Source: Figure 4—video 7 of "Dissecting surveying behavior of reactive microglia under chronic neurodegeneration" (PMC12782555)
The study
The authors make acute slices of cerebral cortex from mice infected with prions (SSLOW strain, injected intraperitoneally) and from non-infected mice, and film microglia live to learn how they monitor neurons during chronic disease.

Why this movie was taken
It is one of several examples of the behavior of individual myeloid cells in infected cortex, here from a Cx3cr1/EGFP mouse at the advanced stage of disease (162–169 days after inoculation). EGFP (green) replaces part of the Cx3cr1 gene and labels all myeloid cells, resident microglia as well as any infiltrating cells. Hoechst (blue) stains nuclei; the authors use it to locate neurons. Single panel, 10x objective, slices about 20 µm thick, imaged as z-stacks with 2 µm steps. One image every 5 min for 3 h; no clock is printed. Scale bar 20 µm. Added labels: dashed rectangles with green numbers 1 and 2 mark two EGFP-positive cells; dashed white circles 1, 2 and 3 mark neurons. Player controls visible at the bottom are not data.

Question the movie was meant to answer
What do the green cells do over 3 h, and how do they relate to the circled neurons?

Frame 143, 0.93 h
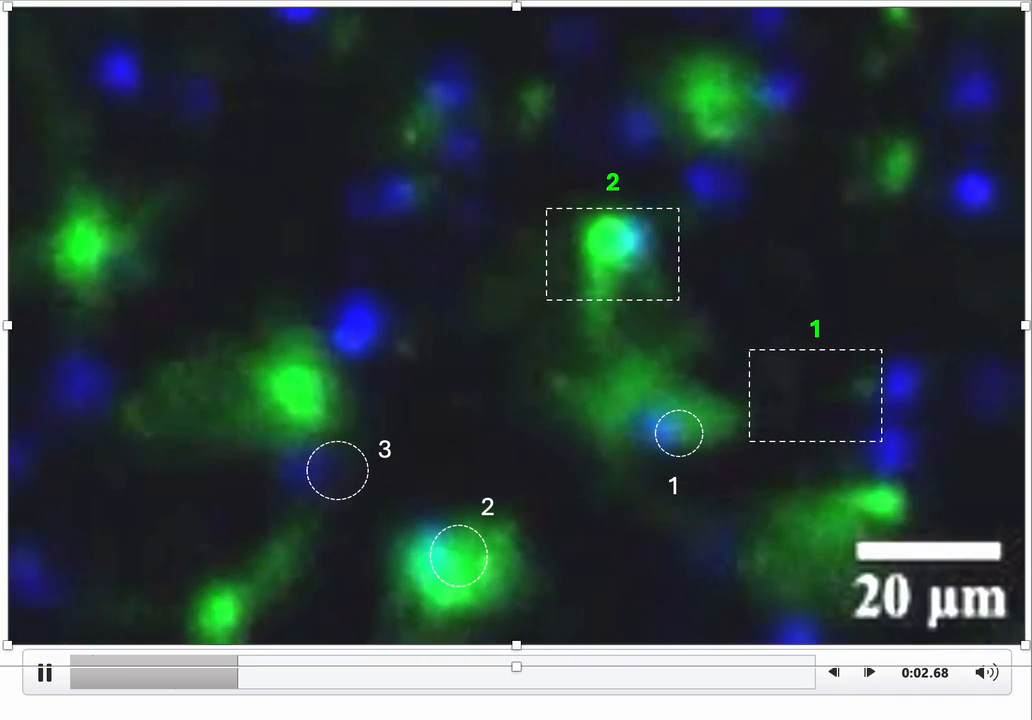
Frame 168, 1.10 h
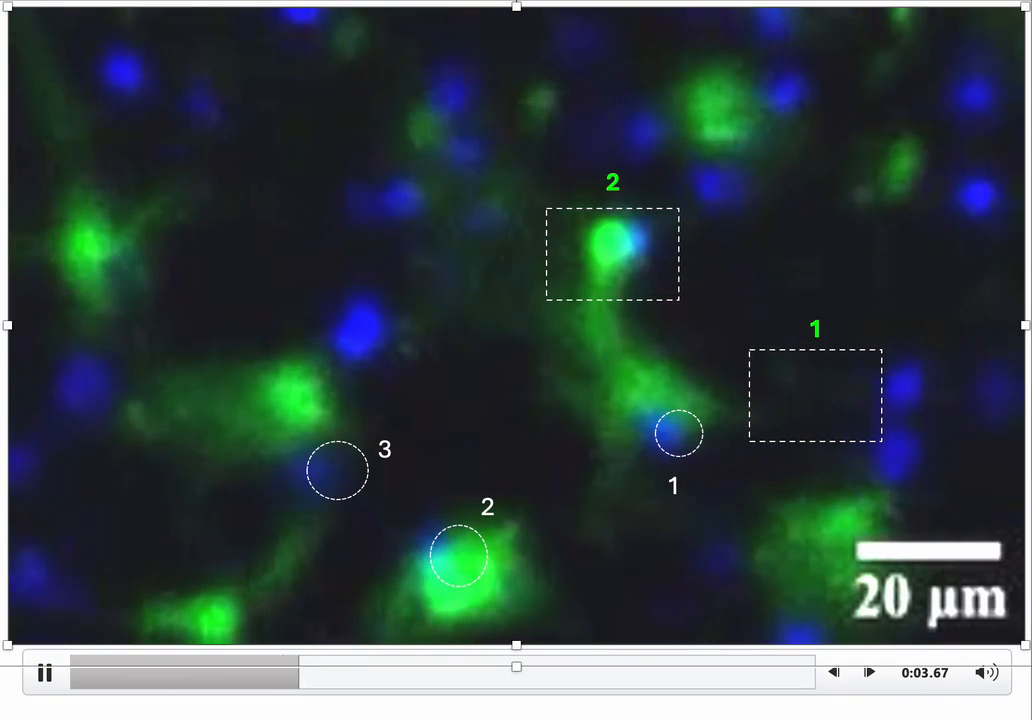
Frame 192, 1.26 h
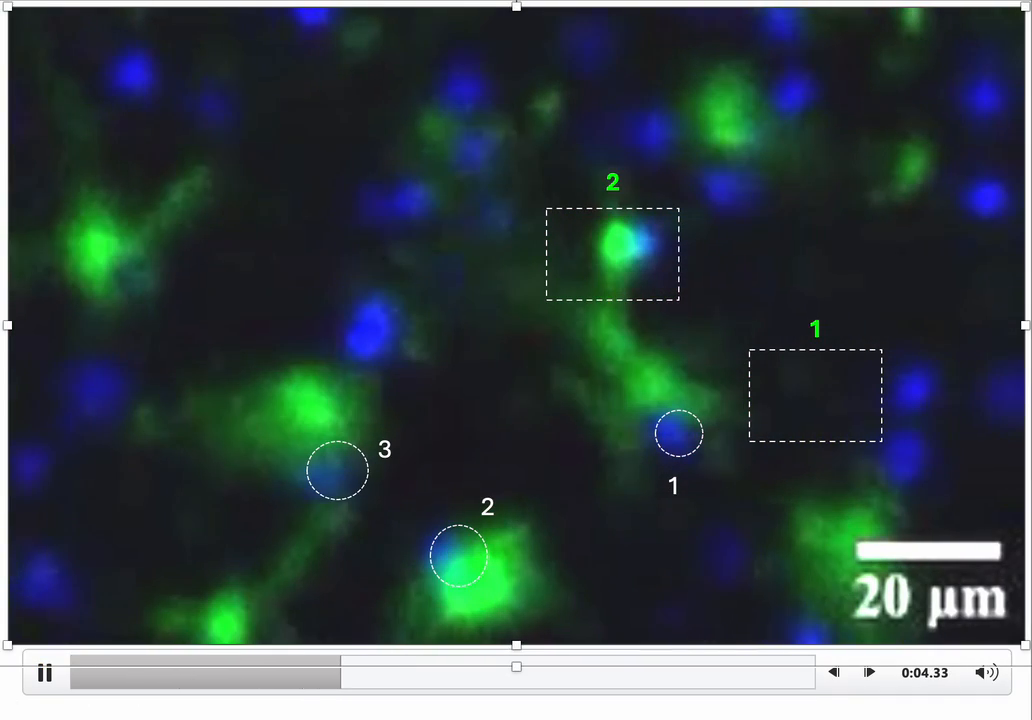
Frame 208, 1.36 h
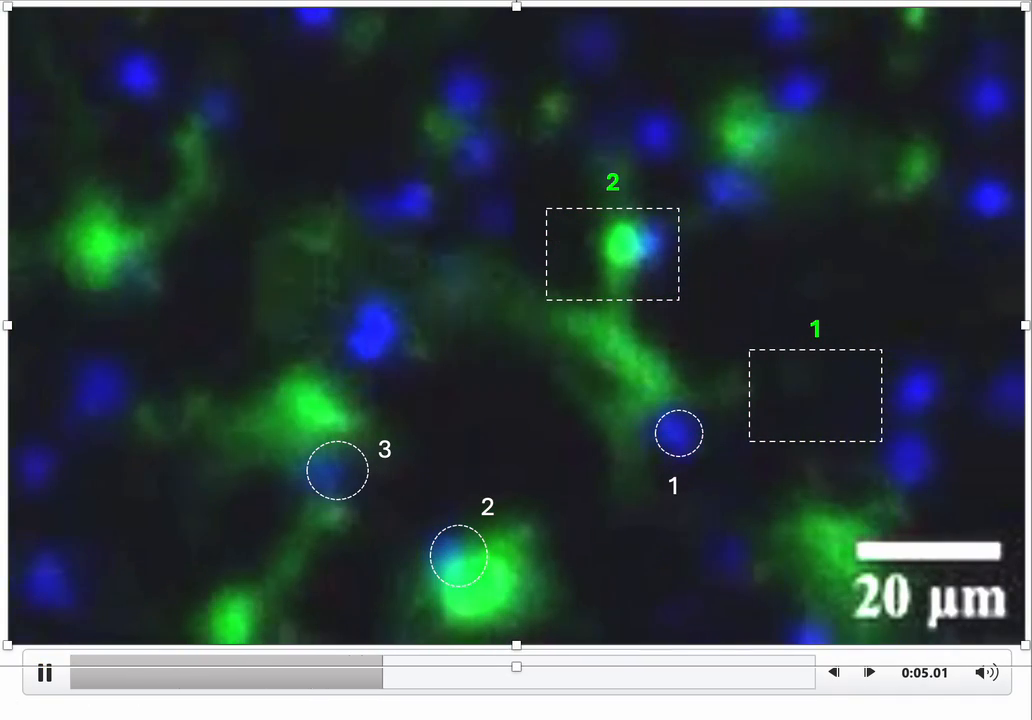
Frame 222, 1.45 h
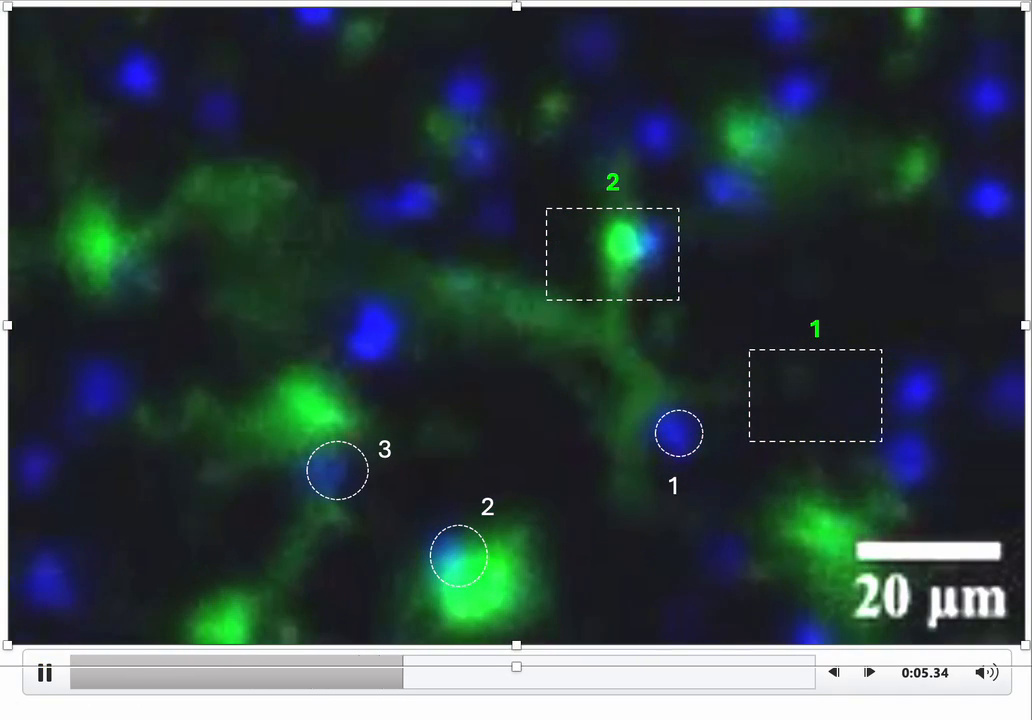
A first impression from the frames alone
A faint veil precedes cell 1 along its route, then its cytoplasm pours into it. Seen: a very dim EGFP haze appears beyond cell 2 at 0.93 h, widens through 1.26 h, becomes a band with a separate patch farther ahead by 1.36 h, and fills with the main EGFP mass by 1.45-1.59 h. In slice time the veil leads by about 30 min. The mass then covers roughly 40 µm in 15-20 min, at 2-3 µm/min. Inference: cell 1 may scout with a thin lamella, pause beside the neuron, then translocate in a burst. That differs from steady crawling and is fast for a parenchymal microglial body. The veil's owner is not certain.

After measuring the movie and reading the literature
Microglia reach out first, then move in bursts
In a prion-infected brain slice, a dim, broad sheet spread beside a stalled immune cell for about 40 minutes, first one way and then another, before fluorescent material, probably the cell itself, moved along it within 10 to 20 minutes.

Two tests this finding needs could not be run: a nucleus or membrane marker showing whose protrusion the veil is, and any test that it guides the cell. Cell 1's nucleus could not be followed.

What is seen is clear. Cell 1 reaches neuron 1 and stalls. At 40 min a dim EGFP sheet appears beyond neighbouring cell 2: a flat 25 grey levels becomes 36 in one interval and stays raised until 80 min, while control boxes stay level to 70 min. It grows to about 860 µm². It does not simply mark the later route. It first spreads up and left, peaks there at 60 min, withdraws, and then swings left. At 75-85 min the signal at neuron 1 drops as the corridor fills, and the trailing bulk covers about 30 µm in 10 min. The first reader's 2-3 µm/min is about right. The paper's mean speeds, up to about 0.55 µm/min, are whole-track averages, which a burst should exceed.

Whose sheet it is remains an inference. Loss and gain do not balance exactly, and cell 2's box dims while the sheet first grows, although it was dimming before. Much of the gain at 75-85 min lies near the leftmost cell, whose process may contribute. I put ownership by cell 1 at about 65%.

The order of events holds without this overlap in 2 of 2 labelled migrating cells measured in Figure 4 video 3. Cell 2's fan reaches from 26 to 65 µm ahead over 23 intervals while its body moves about 5 µm; the body then travels 37 µm in six intervals. Cell 1 waits 21 intervals, then moves in two bursts. By eye, 3 of 3 other infected movies agree, but these were chosen for migrating cells. The single non-infected movie shows no relocation in the frames viewed, so it cannot test the order.

This order is the authors' own result: process extension, then body translocation along it, with pauses and retraction of other processes (Fig. 4d). Fig. 4b traces this very cell. The nearest paper is therefore the source itself. What is left as new is modest: the sheet form, one change of sector, a lead of 40-45 min at the base but 5-10 min at the far end, and step-by-step burst speeds. Sheet-like pathfinding protrusions are known in neutrophil-like cells.

Verdict: observation confirmed; protrusion-then-burst supported in the cells counted; scouting untested, and the first veil direction did not predict the body's direction. Membrane-labelled 3D imaging faster than once a minute would settle ownership.

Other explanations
(1) Veil grown by cell 2, later entered by cell 1: about 18%. For: it first appears beside cell 2's stem, and cell 2's box loses 240 thousand units at 40-60 min while neuron 1 loses 145. Against: that box was already losing signal before the veil; the base of the veil goes when the band departs, and cell 2 then moves down to neuron 1.
(2) A third cell rising from below focus: about 10%. For: 10x optics, the four-region total rises from 2808 to 3428. Against: the drop at neuron 1 coincides with the corridor's gain.
(3) Process of the leftmost cell: about 4% as the whole cause, likely a contributor at the far end, where 373 of the 534-unit gain lies. Its process is visible there before the band arrives. It does not explain the base.
(4) Out-of-focus light of cell 1's own body: about 2%. The bright body is at neuron 1 at the same time.
(5) Gain, drift or compression: about 1%. Controls were flat to 70 min; block edges near 75 min are compression, so the fine outline is not trustworthy.

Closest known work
NEAREST: PMC12782555 (source, opened): same cells, same order of process first and body after, pauses, unused processes retracted. Left as new: the broad sheet and its sector change (1 of 1 event), the lead time, and the step-by-step burst speed.
PMC5614560 (opened, passages): neutrophil-like cells make thin lamellar sheets that help turning and are proposed to search space; different cell type, resolved in 3D.
PMC10629543 (opened, passages): adult microglia relocate in vivo, scored over 12-h windows; no protrusion-then-burst sequence in what I read.
PMC13365027 (opened, few passages): aged-mouse slices with somatically mobile microglia (search abstract).
PMC11790904, PMC7490296 (not opened, search abstracts): neurons migrate by leading-process extension followed by saltatory body translocation.

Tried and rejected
Tracking cell 1's nucleus after removing static nuclei and green bleed-through failed: peaks were other, drifting nuclei; one blue rise at 85 min is only suggestive. High-threshold tracking merged with cell 2 or the leftmost cell, so route profiles were used. Exact signal conservation as proof of ownership was rejected after three background levels showed imperfect balance and a simultaneous loss in cell 2's box. The highest fan-tip threshold in video 3 was unstable (11-58 µm) as the fan dimmed; the two lower thresholds agreed within 2 µm. Lead times in videos 1, 4 and 5 were not measured. First script ran out of memory.

